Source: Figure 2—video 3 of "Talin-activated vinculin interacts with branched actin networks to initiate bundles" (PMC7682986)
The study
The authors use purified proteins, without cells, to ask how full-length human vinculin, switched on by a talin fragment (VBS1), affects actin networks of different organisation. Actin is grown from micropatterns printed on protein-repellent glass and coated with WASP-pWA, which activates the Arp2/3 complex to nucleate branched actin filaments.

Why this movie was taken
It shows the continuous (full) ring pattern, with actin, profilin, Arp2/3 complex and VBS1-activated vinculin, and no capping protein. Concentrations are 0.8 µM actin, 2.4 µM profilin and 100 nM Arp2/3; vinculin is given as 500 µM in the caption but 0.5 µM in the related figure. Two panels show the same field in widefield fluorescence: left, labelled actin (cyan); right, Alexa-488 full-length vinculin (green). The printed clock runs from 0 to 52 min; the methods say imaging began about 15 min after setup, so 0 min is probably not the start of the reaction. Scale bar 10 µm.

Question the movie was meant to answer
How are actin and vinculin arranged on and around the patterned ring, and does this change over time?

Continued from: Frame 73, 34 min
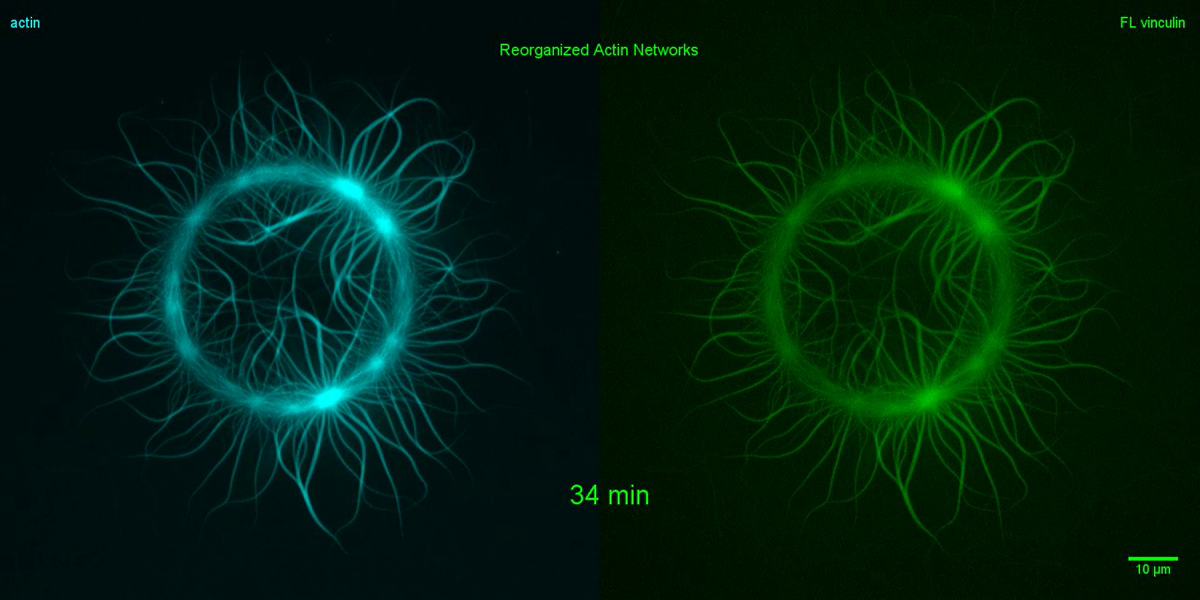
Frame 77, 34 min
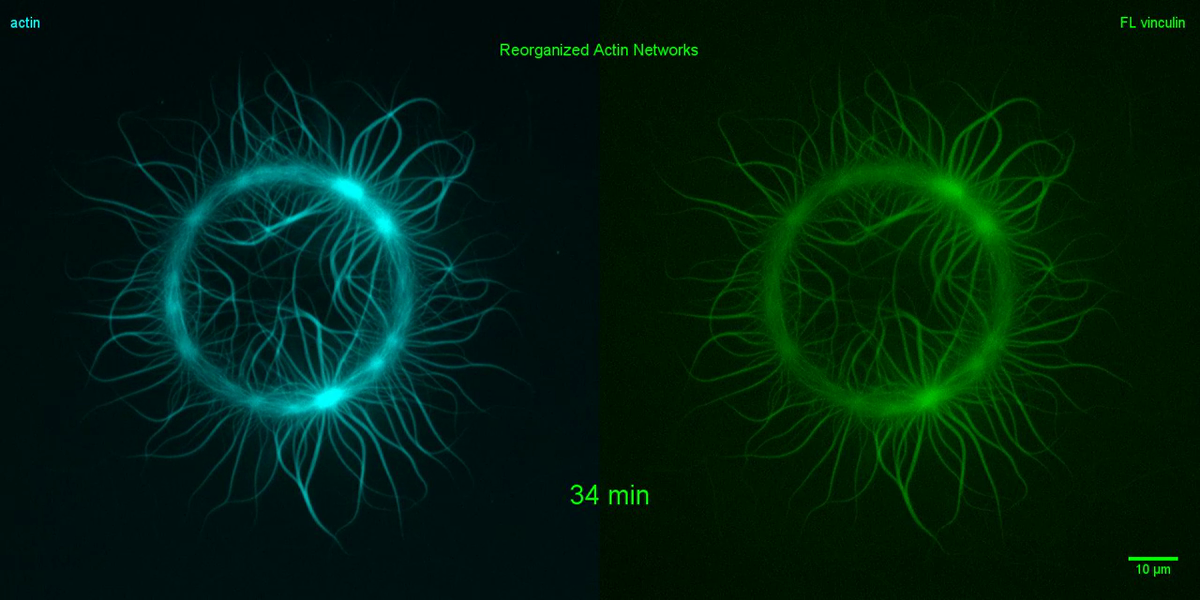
The network has not moved on: the clock stays at 34 min and every ray, loop and node matches in both actin and vinculin, so this is the same moment held on screen. The absence of tip growth therefore says nothing about monomer supply, and the unchanged junctions are no further evidence that the crosslinks are stable.

The held view does show vinculin at the small star-shaped node beside the ring, where several rays converge and actin is also bright. Vinculin is therefore present where it could link the rays. The extra signal probably reflects more filaments packed or overlapping there, so it does not show that vinculin is selectively enriched at the junction.

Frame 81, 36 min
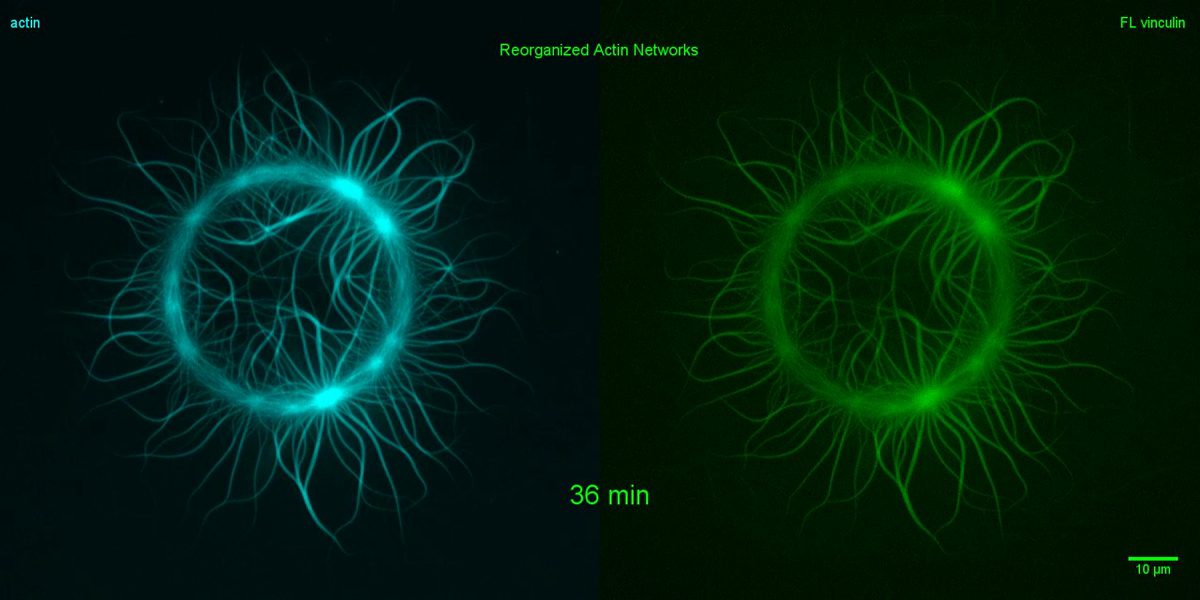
The network is still elongating, and one growing end changes direction. The longest ray below the focus opposite the brightest pair adds about 1 µm, but its tip now turns sideways just beyond the place where it met the neighbouring bundle, so it lengthens without moving farther from the ring. Other outer tips gain from almost nothing to nearly 2 µm in 2 min. Barbed ends are therefore probably still being fed; the smallest steps are within the uncertainty of faint tips.

The turn could arise because the contact holds the bundle behind it while the flexible end bends freely, or because the end follows a few filaments from the other bundle. The images do not separate these.

The inner nodes, hooked rays and outer loops keep their shapes, and the foci stay separate. Vinculin still follows the rays and foci without visible redistribution. The older bends persist as growth moves beyond them, as expected if roots and contacts are held passively, probably in part by vinculin.

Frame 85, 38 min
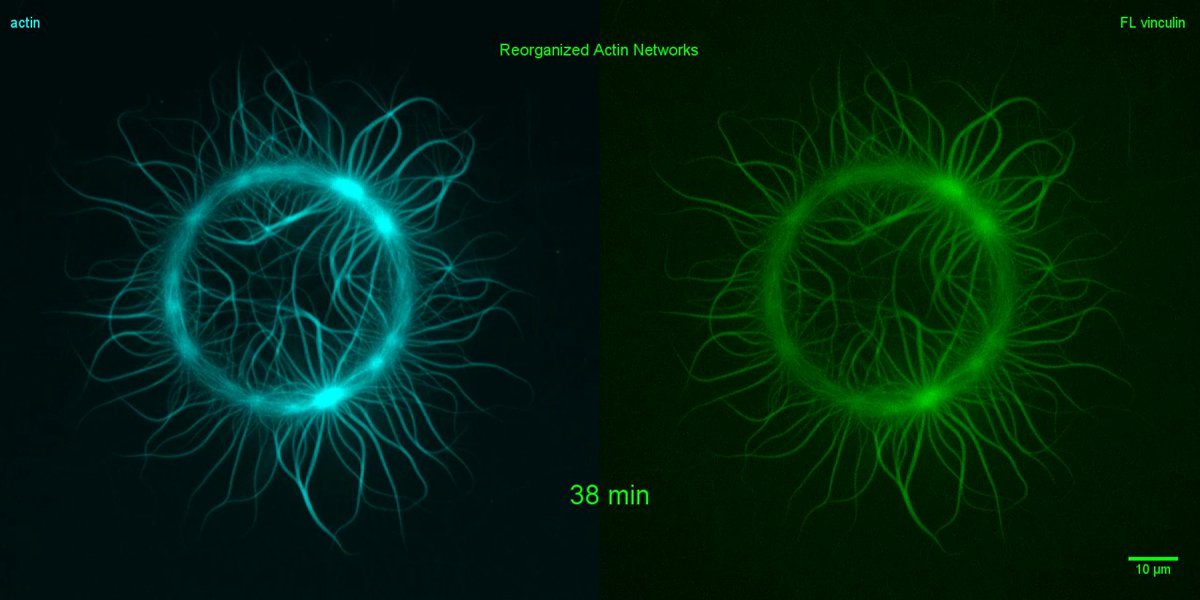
The network is still elongating at its free ends. The longest ray below the focus opposite the brightest pair adds about 1 µm along its sideways-turned tip in 2 min, and several other outer rays gain roughly 1–2 µm. Profilin-actin is probably still reaching open barbed ends.

The bundle that met this ray has not ended there: a faint thin end now continues past the junction. The two bundles therefore cross or touch along their sides rather than blocking each other at the tips, which suits side-binding vinculin tails.

Behind the tips, the crosslinked framework holds. The thick inner ray from the brightest foci still meets thinner rays at the same node, the hooked rays keep their bends, and the outer loops stay open. Vinculin remains along the foci and rays without visible redistribution. Growth is thus confined to the free ends, with no sign of contraction.

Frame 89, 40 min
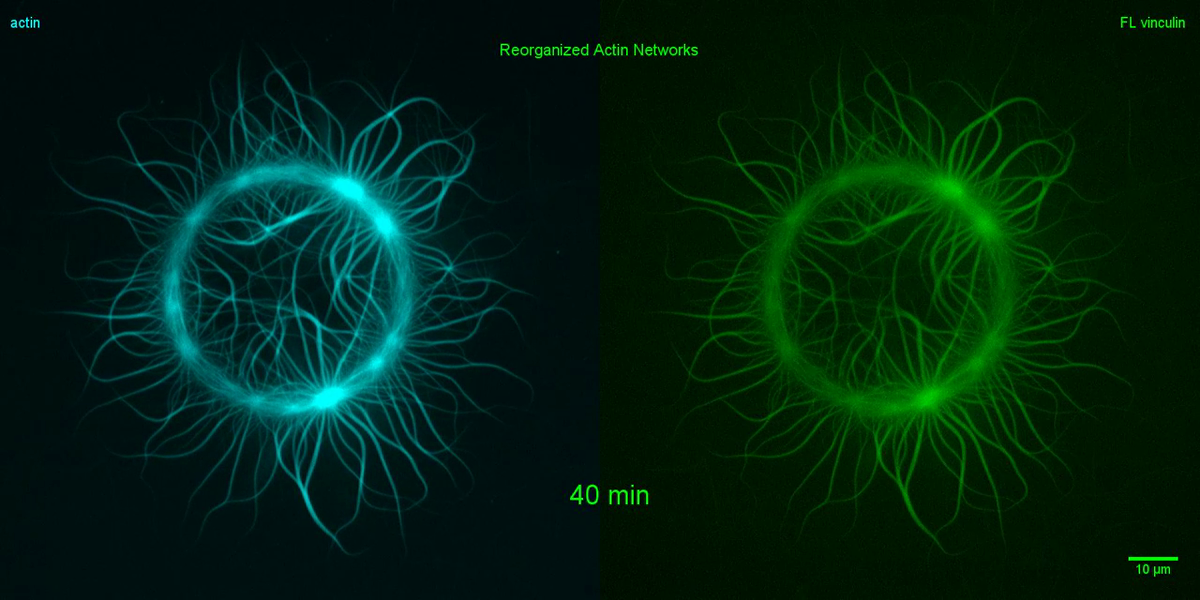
Growth is uneven in these 2 min. The longest ray below the focus opposite the brightest pair adds about 2 µm along its curving tip, while several thin outer rays elsewhere advance less than half a micrometre. Such differences reverse from step to step, so they probably reflect faint, few-filament tips more than profilin-actin running out.

The older parts of the rays neither shorten nor thin, and vinculin stays along them. The listed mix contains no severing or disassembly factor such as cofilin, so filaments would be expected to accumulate rather than turn over quickly. That slow turnover probably helps to preserve the bends, alongside vinculin crosslinks; lasting shapes therefore cannot be credited to vinculin alone. The inner nodes, outer loops and foci hold their places, again without contraction.

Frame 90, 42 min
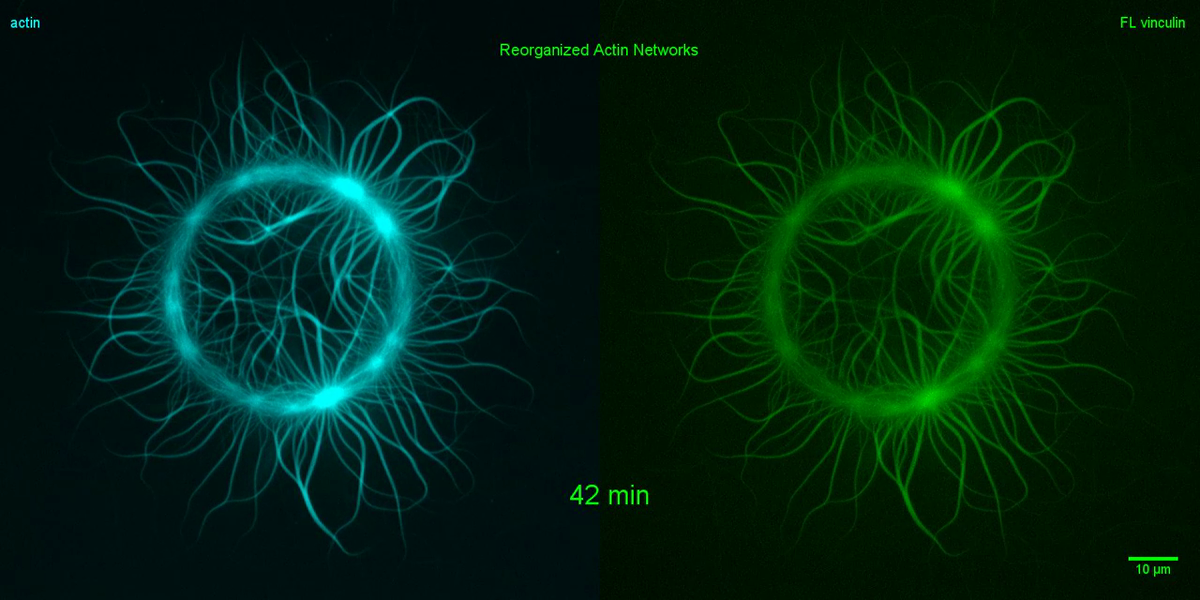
The network continues to elongate slowly at its free outer ends. The longest ray below the focus opposite the brightest pair adds about 0.6 µm along its curved tip, and other outer rays gain about 0.6–2 µm in 2 min, so profilin-actin still seems to reach open barbed ends. Some ends curl toward their neighbours rather than growing straight outward, most clearly on the arc between that focus and the star-shaped node, where new contacts are close to forming.

Inside the ring, rays already linked into a web keep their bends and nodes. If their ends were blocked but still growing, polymerisation should compress and buckle them further. None visibly bends more, so the ends probably slide past the nodes or have nearly stopped. Vinculin still follows the same rays and foci, which keep their places, consistent with side-to-side crosslinks that hold bundles without contracting them.

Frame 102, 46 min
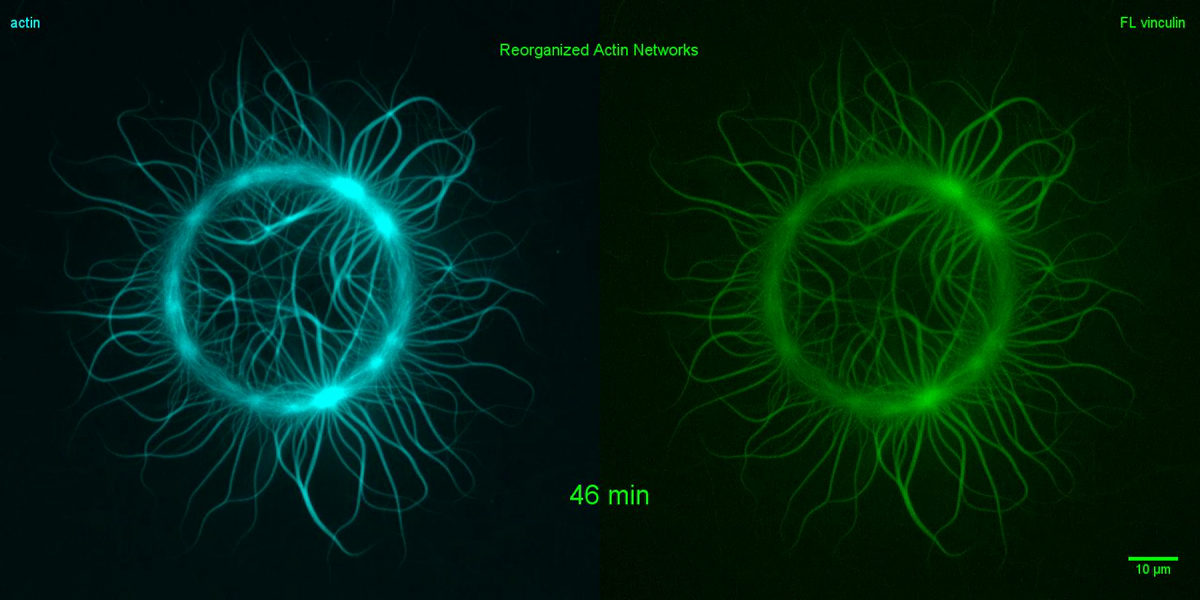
The network is still elongating and still making new connections. Outer rays gain about 1.5–3 µm in 4 min. Since 34 min their pace has averaged about 0.5 µm per min, against roughly 0.6 before, so growth has slowed only slightly, if at all. Falling profilin-actin, bleaching of faint tips or tips leaving focus could each account for so small a difference.

On the arc between the opposite focus and the star-shaped node, curling outer ends have now met their neighbours and closed fresh loops. Contacts therefore keep forming wherever lengthening, flexible ends come within reach, and vinculin along these rays could retain them.

The older architecture does not respond to this. The inner web keeps its nodes and bends, the earlier outer loops stay open, and the foci remain separate, with vinculin along the same actin. Shape seems to be held by anchored roots, slow filament turnover and probably vinculin crosslinks.

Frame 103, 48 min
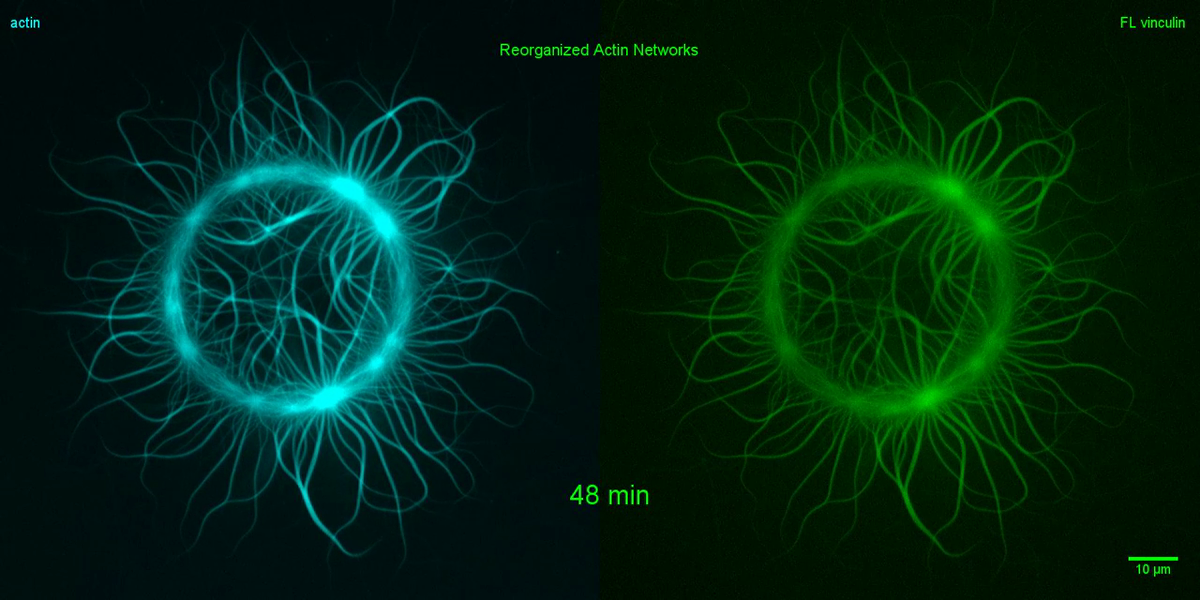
The network is still elongating at thin outer ends, while its older parts are unchanged over these 2 min. Rays that can still be followed gain about 0.4–1.8 µm, including the curved tip of the longest ray below the opposite focus. Barbed ends are therefore probably still supplied with profilin-actin at close to the recent pace.

The inner nodes, hooked rays and outer loops keep their places, with vinculin still along them. Even outer rays that touch no visible neighbour keep their curves. A free single filament, with a persistence length near 10 µm, should change shape noticeably in 2 min, so crosslinks between rays cannot be the whole explanation. Vinculin bundling within each ray probably stiffens it, while crowding or contact with the surface may also damp its motion. The foci remain separate, so contraction is still absent.

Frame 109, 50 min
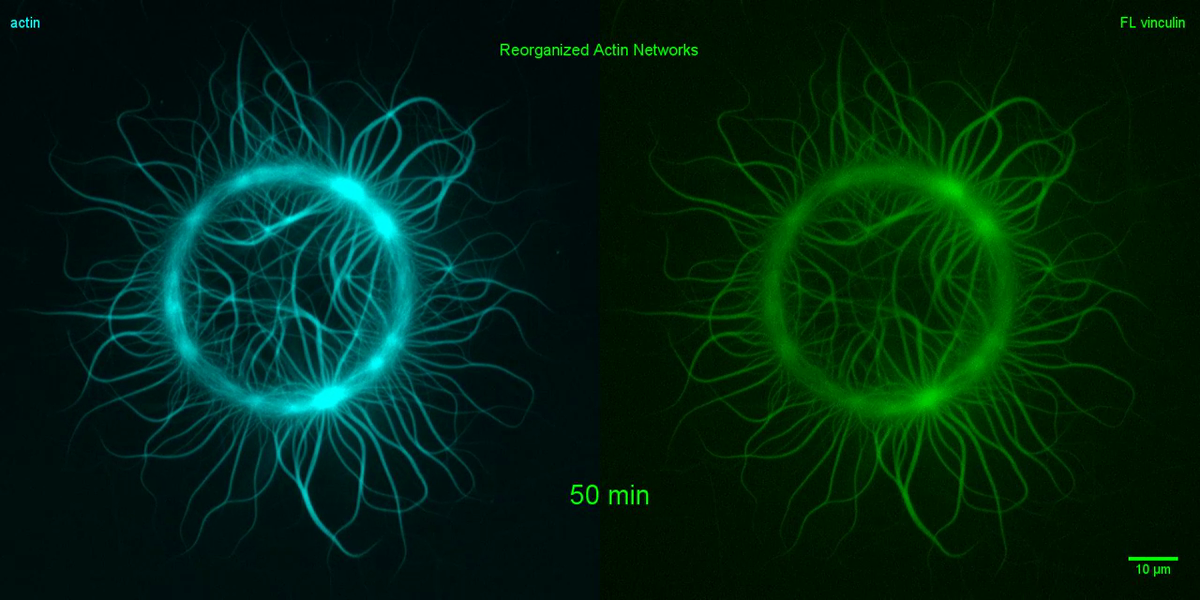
The network keeps growing at some free ends. Several thin outer rays gain about 1 µm in these 2 min, while the longest ray below the opposite focus shows no measurable advance. The supply of profilin-actin has therefore not visibly run out; a pause at one faint tip is within what earlier steps showed.

The older rays neither shorten nor thin, so the filaments are not visibly depolymerising. On the arc away from the brightest foci, a faint thin end now bridges a hooked outer ray and its neighbour. The bridge spans more than one step of usual growth, so part of it probably grew out of focus or swung into place. It may be another contact made by a flexible end, or an overlap in projection. Vinculin still lies along the same rays and foci, and the loops, inner nodes and foci keep their places, without contraction.

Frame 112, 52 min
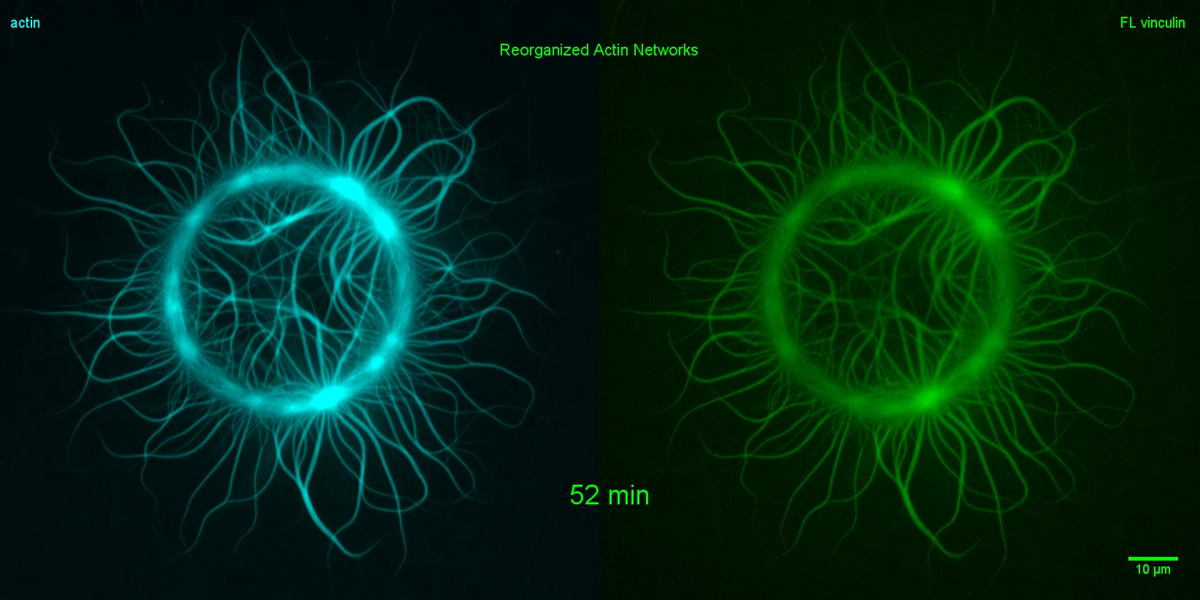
The network is still adding actin at thin ends in these 2 min. Several outer tips gain about 1 µm, while the longest ray below the opposite focus barely advances. Some tips have now reached the limit of the field, so they can no longer be followed. Vinculin looks slightly brighter across the ring, rays and background together, which fits a focus or exposure change better than new binding to actin.

The inner nodes, hooked rays and outer loops remain, and the foci have neither fused nor left the ring. Over the whole movie, rays grew from foci already present at the start, and flexible ends kept meeting, first beside the brightest foci and later farther out, as long as they lengthened. Clear junctions stayed put afterwards. Vinculin lay along the actin throughout, so it probably bundled and crosslinked it passively, without contraction. The paper's vinculin-free ring fills in and grows a fringe too, but without bundles or loops, so these probably depend on vinculin, whereas the foci need not.

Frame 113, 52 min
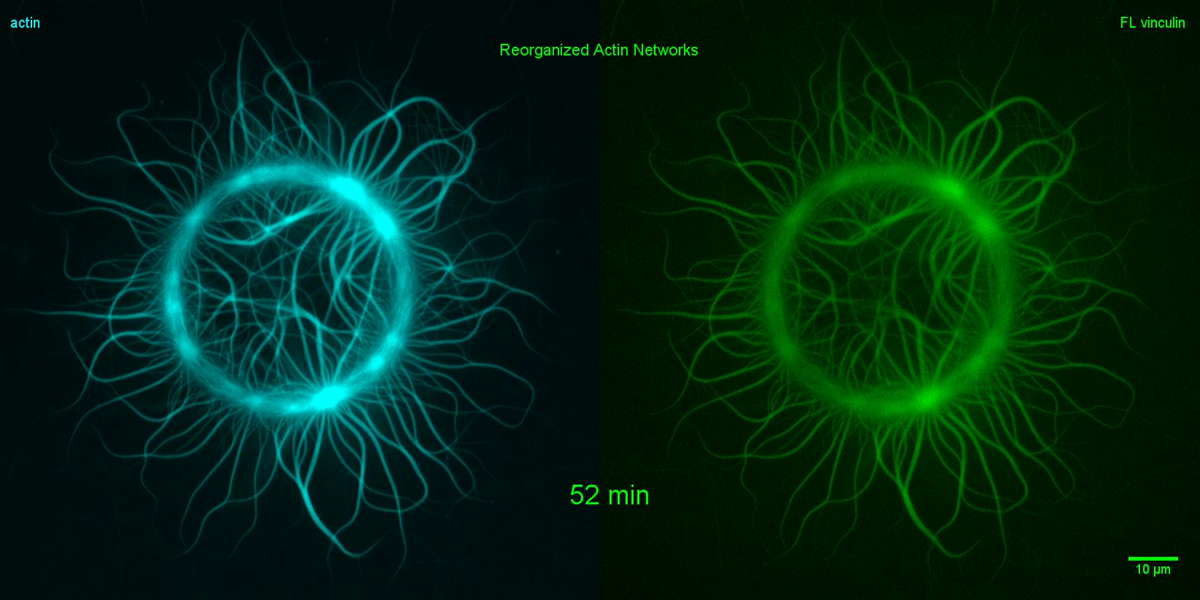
The network has not moved on: the clock stays at 52 min and every ray, loop and node matches in both actin and vinculin, so this is the same moment held on screen. It cannot show whether barbed ends are still growing.

The held view does show that rays also join on the side around the focus opposite the brightest pair. Some with separate roots merge into one thicker bundle, and others bend round toward a thinner neighbour to form wide loops. Vinculin follows both arrangements. If barbed ends lead outward, the merged rays are probably near parallel and the loops bring ends together at steep angles, so vinculin may link both, though projection could mimic contact.

The widest loop joins about 27 µm from the ring, and its thicker ray curls to about 30 µm. Such distant contacts could form only after long growth, so linking has depended on how far the ends have grown, not on an early phase of crosslinking alone.

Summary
PWA on the ring activates Arp2/3, which nucleates branched actin, and uncapped barbed ends elongate from profilin-actin. VBS1-activated vinculin binds along the filaments and probably crosslinks them into bundles. At 0 min dense foci with aster-like rays already existed. Actin then filled the weaker arcs, making the ring more continuous, while the foci brightened in place.

Rays grew inward and outward, reaching about 30 µm beyond the ring by 52 min. Flexible ends began to meet beside the brightest foci by 6 min and formed clear loops by 14 min. Contacts kept forming: rays crossed the ring's centre at 20–24 min, two long outer bundles met at 26–28 min, and further loops closed at 42–46 min. Established nodes did not shift measurably after 20 min, so there was no visible contraction, as expected without myosin.

Growth slowed only slightly, from about 0.6 to 0.5 µm per min, and had not stopped by 52 min. The longest ray below the opposite focus seemed to pause after 34 min mainly because its tip turned sideways beyond a junction.

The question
Actin forms a continuous dense ring with fixed foci, surrounded inside and out by long curved rays that increasingly join. Vinculin follows actin throughout: on the ring, the foci and the rays, including newly grown lengths.

The arrangement changes with time. Isolated asters at 0 min become a fuller ring with loops and inner nodes by 26 min, then a denser, longer-rayed and more connected network up to 52 min.

The movie answers the descriptive question clearly. The paper's vinculin-free ring helps with cause: it also starts as bright segments that spread and fill, but its filaments form a diffuse fringe without thick rays, loops or nodes. Bundling and linking therefore probably depend on vinculin, while the starting foci need not. That ring is larger and only one example, so the comparison is qualitative.

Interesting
1. Foci form on a continuous pattern and never move. Because a vinculin-free ring also starts patchy, uneven pWA or chance early branching, which then amplifies itself, is the likelier origin. Vinculin might still help the foci to persist, since the control becomes more even, but display saturation weakens that comparison. Label pWA, image from mixing, and add vinculin late.

2. Foci stand out less in vinculin than in actin, most clearly early, when actin is not saturated; by the end the two contrasts are similar and actin is saturated. At 20 min the vinculin-to-actin signal in the brightest opposite focus is about two thirds of that along rays. Vinculin may favour bundled filaments over branched actin, or penetrate dense foci poorly. Confidence is low, because free vinculin and display scaling affect the ratio. Measure raw, background-corrected ratios with an inert actin-binding control.

3. Rays join both side by side and at steep angles, and growing ends continue past the junctions without contraction. Side-binding vinculin may link filaments of either polarity. Lasting contact is well supported, but polarity is a guess from Arp2/3-fascin stars, whose bundles grow with barbed ends outward (PMC2538570). Follow barbed ends by two-colour TIRF, then add myosin: antiparallel links should slide or contract. A tail mutant that binds actin but bundles poorly should lose the contacts.

